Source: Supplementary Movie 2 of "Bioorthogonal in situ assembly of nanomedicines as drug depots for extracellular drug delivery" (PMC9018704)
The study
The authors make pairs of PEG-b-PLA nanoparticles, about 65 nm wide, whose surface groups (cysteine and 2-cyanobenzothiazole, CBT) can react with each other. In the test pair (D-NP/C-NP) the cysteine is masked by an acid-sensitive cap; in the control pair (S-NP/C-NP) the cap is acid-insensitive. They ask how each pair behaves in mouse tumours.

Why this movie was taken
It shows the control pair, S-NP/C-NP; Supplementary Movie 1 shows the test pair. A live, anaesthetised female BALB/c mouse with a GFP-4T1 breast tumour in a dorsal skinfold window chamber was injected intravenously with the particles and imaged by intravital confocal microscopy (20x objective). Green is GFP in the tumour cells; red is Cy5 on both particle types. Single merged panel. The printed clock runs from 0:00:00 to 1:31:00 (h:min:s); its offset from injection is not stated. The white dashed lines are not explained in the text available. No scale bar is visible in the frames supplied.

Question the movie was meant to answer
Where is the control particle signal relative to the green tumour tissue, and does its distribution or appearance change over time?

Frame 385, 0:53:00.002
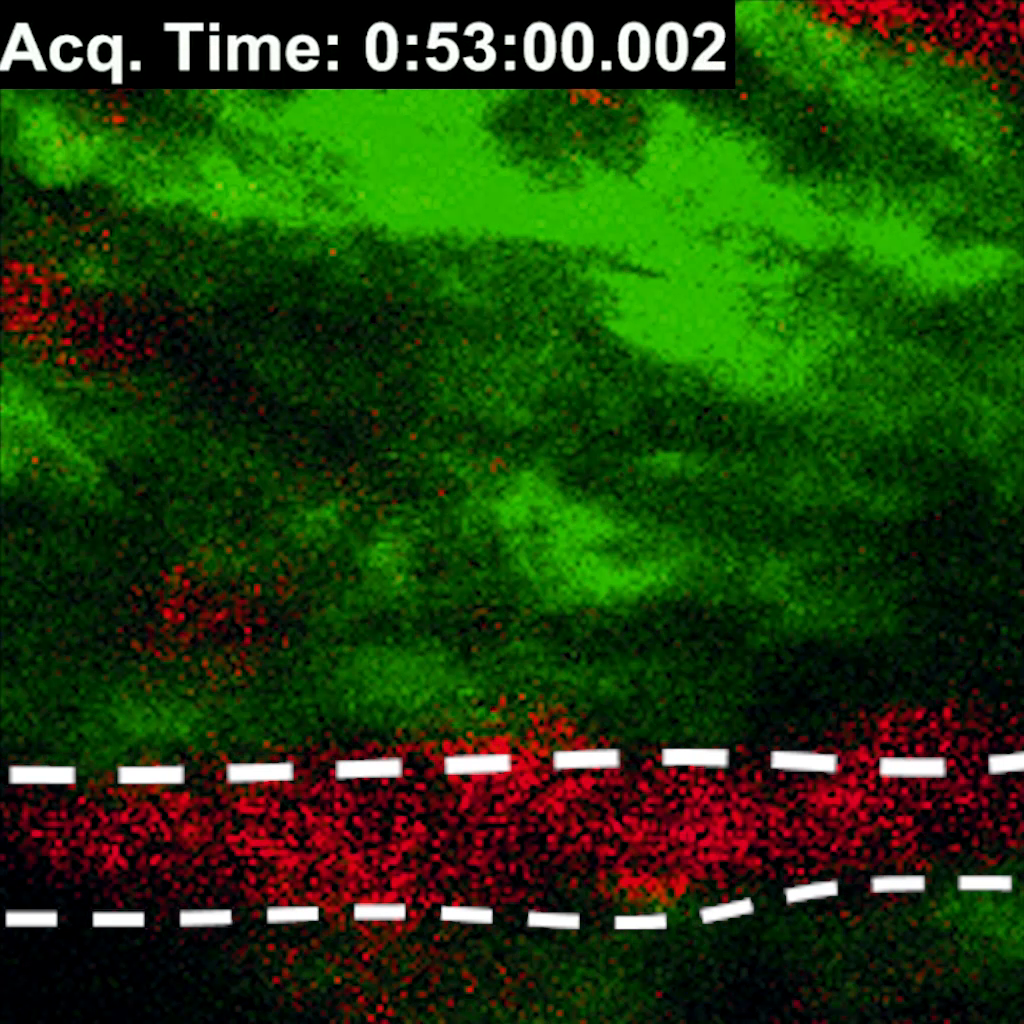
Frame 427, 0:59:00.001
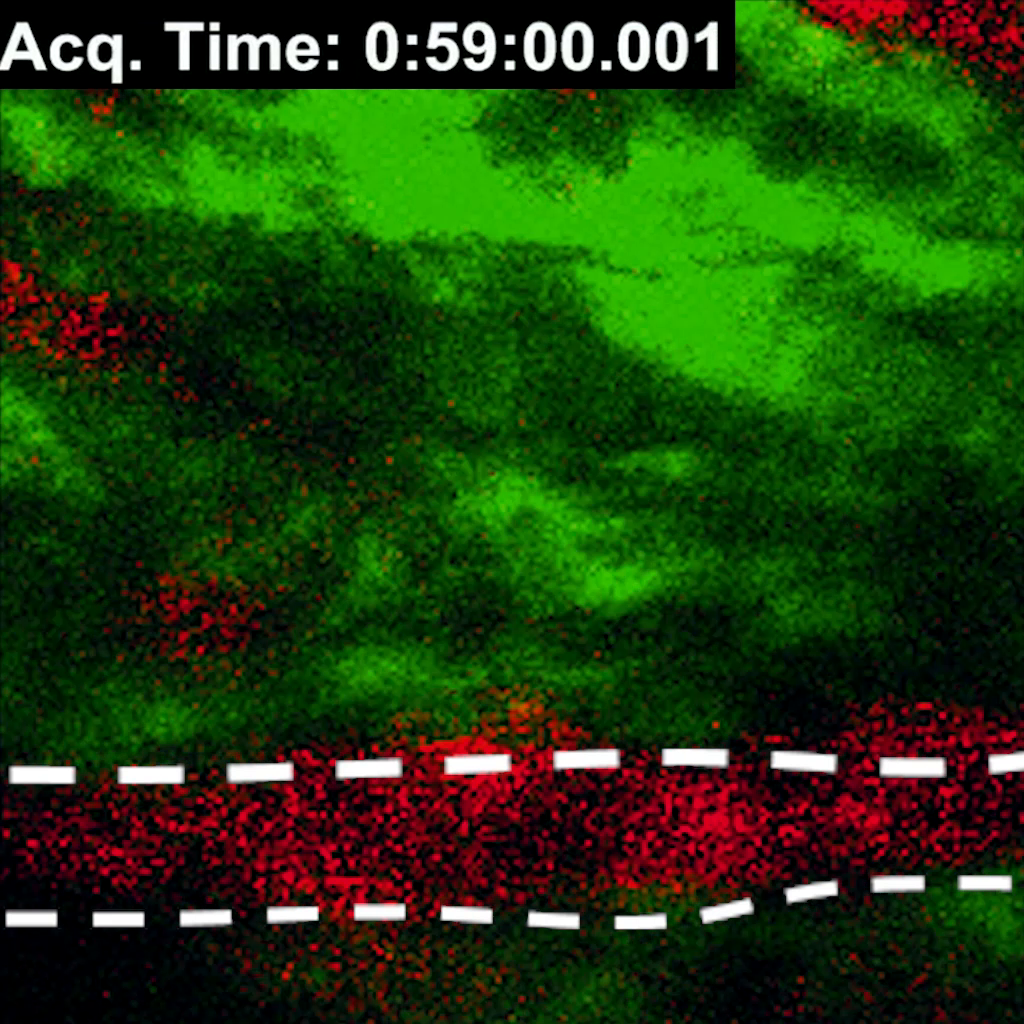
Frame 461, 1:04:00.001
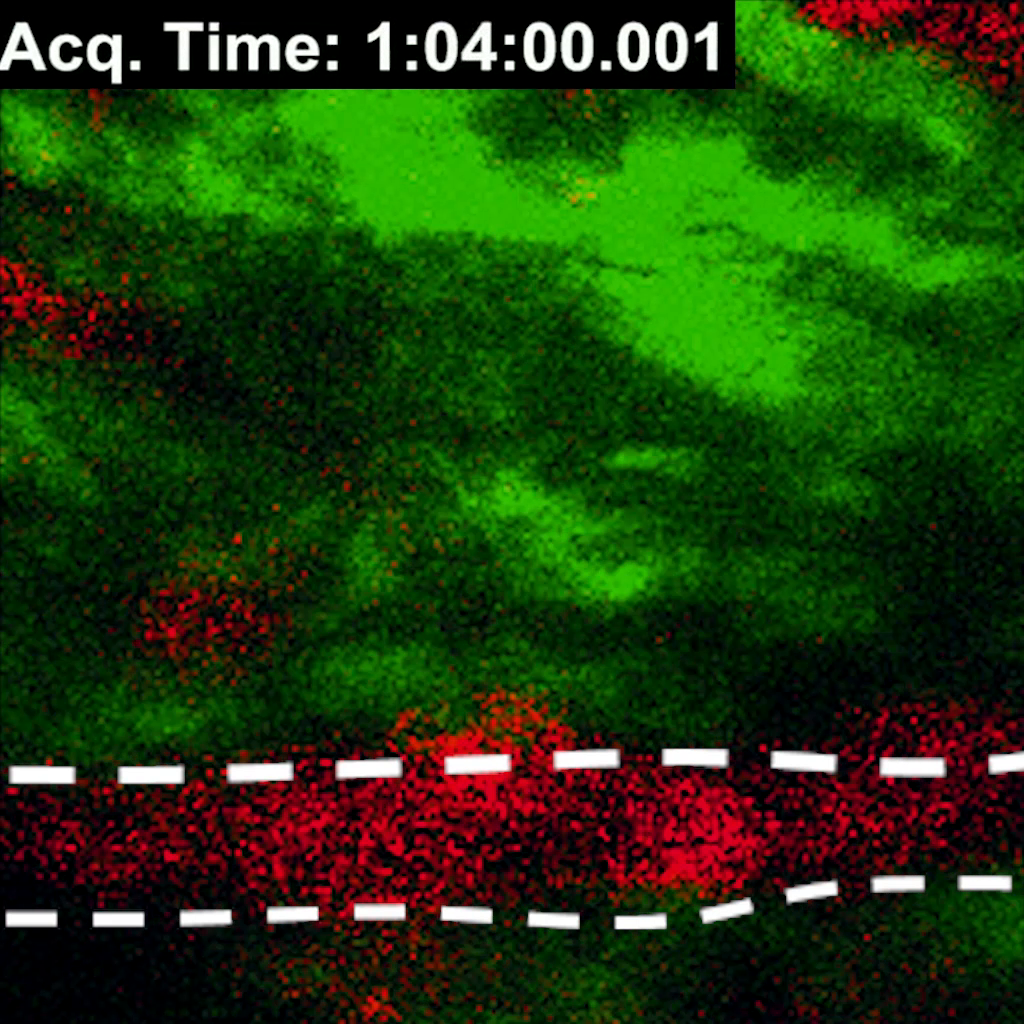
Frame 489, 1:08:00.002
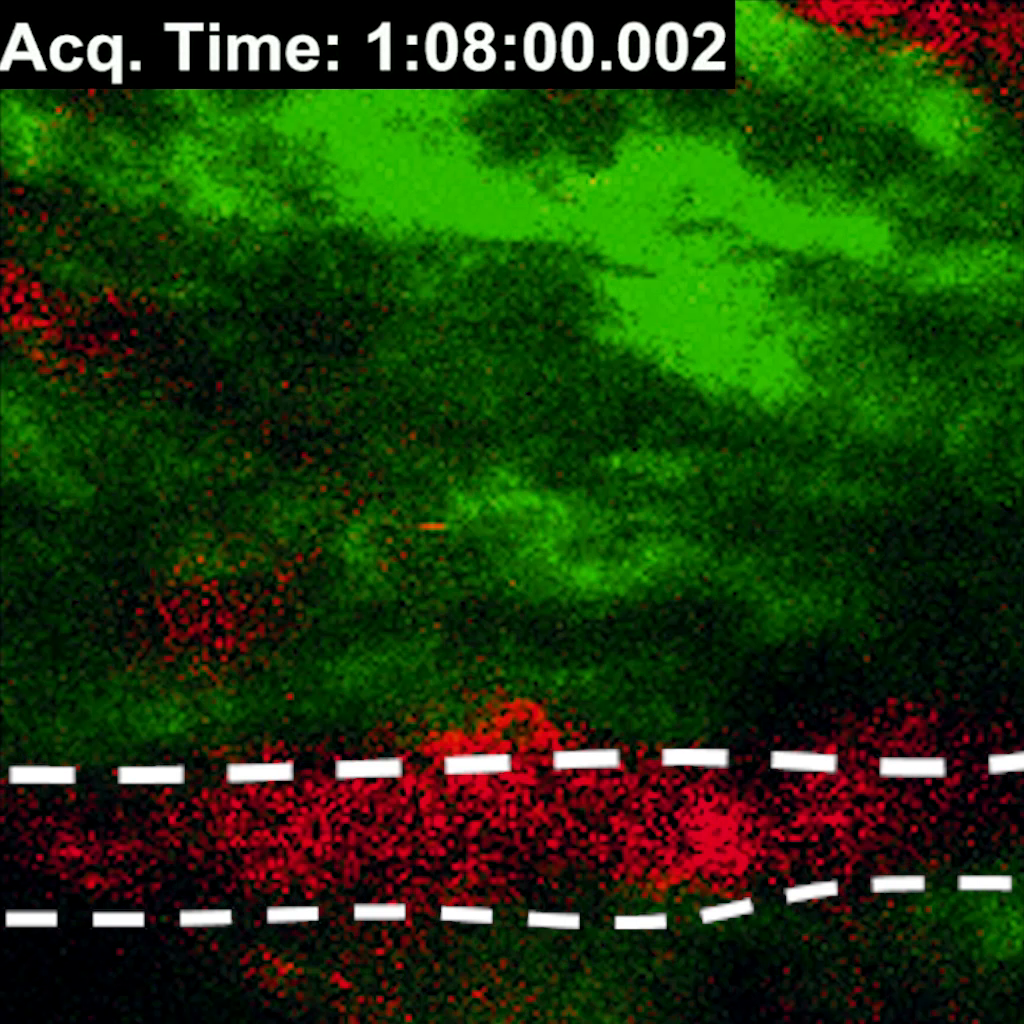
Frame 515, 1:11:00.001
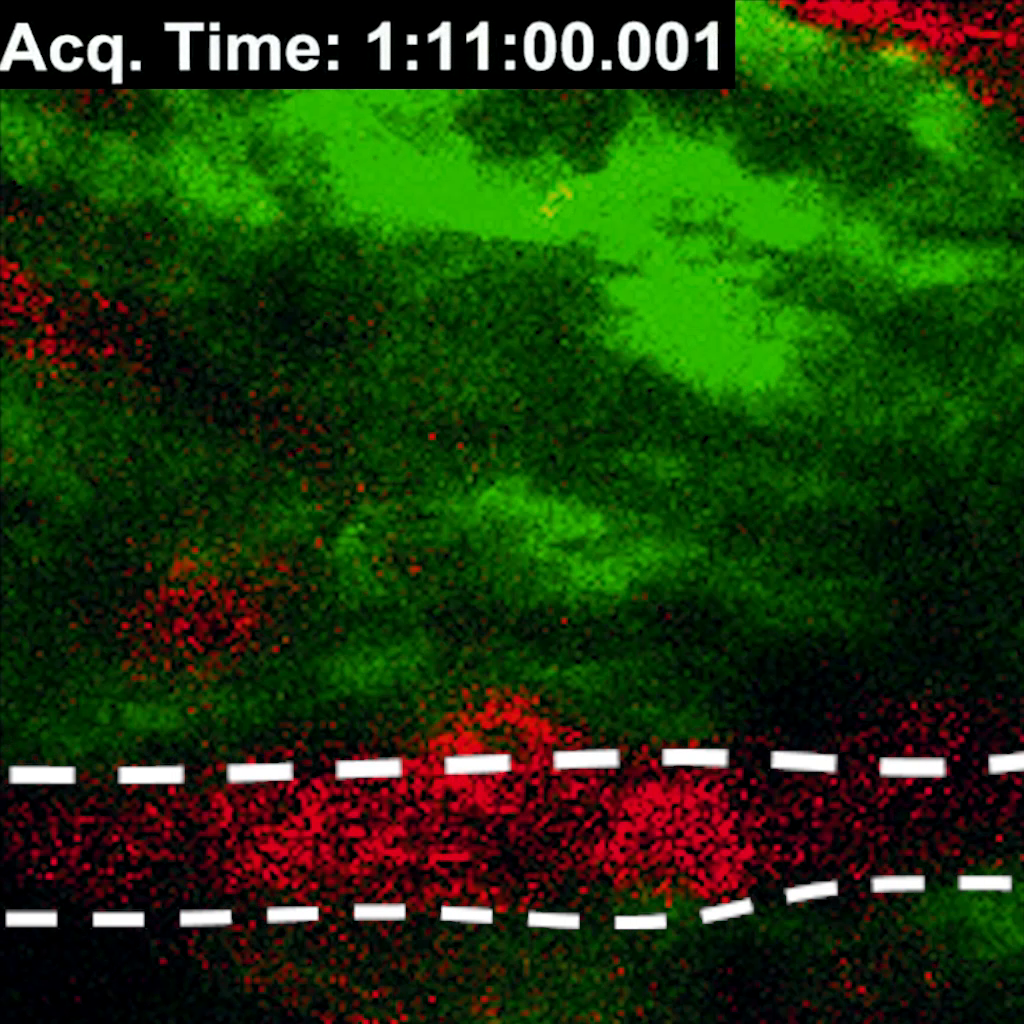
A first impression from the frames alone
A persistent compact Cy5 domain forms at the vessel bend in the pair that should not link. Seen: from about 50-53 minutes one stretch of channel becomes brighter than its surroundings, with a Cy5-poor zone beside it, and stays at that site to 91 minutes while the rest of the channel thins. It loosens and tightens between views. Known: freely flowing, mixed blood should even out within seconds, and bends or width changes can create slow recirculating flow. Inference: a slow-flow pocket, an early thrombus, wall-bound particles or particle-loaded adherent leukocytes could hold signal there, and retained signal would stand out more as freely circulating Cy5 falls. A vessel undulating through the focal plane is the main rival. It matters because compact Cy5 spots in the test pair can be taken as acid-triggered clustering only if the control lacks comparable features for other reasons.

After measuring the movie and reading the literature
Bright patch in control tumour vessel, cause undecided
In one control mouse a patch of particle signal about 60 micrometres wide brightens and stays in one stretch of tumour vessel, but other places in the same view brighten too and the tissue shifts, so the movie cannot tell particles held in the vessel from a changing slice through it.

One stretch of one tumour vessel, in one field of one control movie, becomes a bright island of particle signal. Across 53 distinct images its red signal rises from 44 to 146 display units, while the neighbouring zone rises to about 64 and returns to 37, and the channel further left peaks at 93 and ends at 70. Contrast with the neighbour grows from 1.1 to 4.1. The island is about 59 by 44 µm, using the scale bar of Fig. 3e. This much is seen.

The cause is untested. No z-stack, plasma dye, bleaching or cell label exists, and the tests I could run disagree.

The first reader supposed that held signal stood out as the rest faded. The patch actually gains signal, although plasma Cy5 should be falling (Supp. Fig. 22). So either particles build up here, or the microscope comes to slice the vessel differently.

A timing test counts against the slice account. After correction for noise, green tissue around the patch changed most before 43 minutes and little at 52-73 minutes, when the patch stepped up. Green cells had finished moving in beneath it by 50 minutes, with only 60% of the patch's rise complete. Its fluctuations do not follow the tissue blob, the dark zone or the top-right vessel. An earlier measurement suggesting faster late movement was mostly fading green signal, and I have withdrawn it.

Other measurements favour it. The tissue drifts about 41 pixels and deforms: the best rigid realignment reaches only r=0.65. The drawn outline never moves, so the 'bend' may no longer mark the vessel. Seven of 29 red-bearing sites away from the patch also gain at least 1.5-fold, and a strip at the top right follows nearly the same time course to a higher peak, though the image edge cuts it. The patch is therefore not special to the bend. I put a changed section at 45%, real retention at 38% and leakage at 12%.

The other intravital movie shows no similar island by eye, but it is one different field, and the site count does not separate the two: 19 of 37 sites brighten there.

The paper prints this patch in the 1 h control panel of Fig. 3e, absent at 6 h; no passage I read mentions it. The nearest opened paper, PMC10674452, reports wall-associated PLGA-Cy5 clusters in 4T1 tumours within 20-30 minutes, confirmed with vessel staining. What is left as new is one patch's time course. It does not test the authors' claim, which concerns aggregates at the tumour site from 6 h.

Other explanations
1. Real local retention or slow flow in the vessel (wall clusters, clot, loaded cells), about 38%. FOR: absolute gain while plasma Cy5 falls (about 50% to 20% of dose between 0.5 and 3 h, my reading of; ICR mice, each particle given alone); late step without matching tissue change; persists over 30 min. AGAINST: 7 other sites brighten; gone in the 6 h panel, although that may be a different depth; no evidence of stasis. Fine texture shows no persistence (r 0.013), but the test is invalid because GFP tissue scores only 0.07.
2. Particles leaked outside the lumen, over or under it, about 12%. FOR: red appears in tissue (1 to 52) and beyond the old outline. AGAINST: the patch itself has almost no GFP (5.4 to 1.4); no wall marker.
3. Display or gain alone, about 4%. Dark and bright-green controls are flat over the 16-19 min jump and sites change in opposite directions (9 up, 5 down of 29).
4. Acid-triggered linking, about 1%: acid-insensitive pair, no readout.

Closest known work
Nearest: PMC10674452 (opened). In 4T1 tumours PLGA-Cy5 particles form local clusters of varying size along vessel walls over 20-30 min, placed outside the lumen by CD31 staining. Same: tumour line, dye, related polyester, vessel-associated Cy5. Different: one lumen-wide patch here, with no markers. Left as new: only the time course of one patch already printed in Fig. 3e.
PMC2033835 (opened): red-cell flux changes at least 2-fold in over 50% of tumour microregions in 60 min; same time scale, no particles.
PMC7187339 (opened): axial and lateral motion gives false-positive dynamics; general, not this patch.
PMC4927593 (opened): out-of-plane light in confocal tumour imaging; no such patch in passages read.
PMC3585411 (abstract opening only): model of particle deposition on tumour vessels.

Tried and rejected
(a) First texture boxes overlapped white dashes and gave false persistence; masked, it vanished. (b) Texture persistence as a flow test: positive control too weak (0.07). (c) 'Tissue near the vessel changes faster late': fails after noise correction. (d) Red streaks as flow readout: inseparable from saturated runs. (e) '16 h half-life means plasma Cy5 is steady': contradicted by Supp. Fig. 22. (f) Gain jump: controls flat. (g) Counting brightening sites in Movie 1 as a negative control: does not discriminate, 19 of 37 rise. (h) Calling it an artefact: dropped, since the timing test went against the focus account. (i) Searches for bend-specific pockets or thrombi gave no direct match.

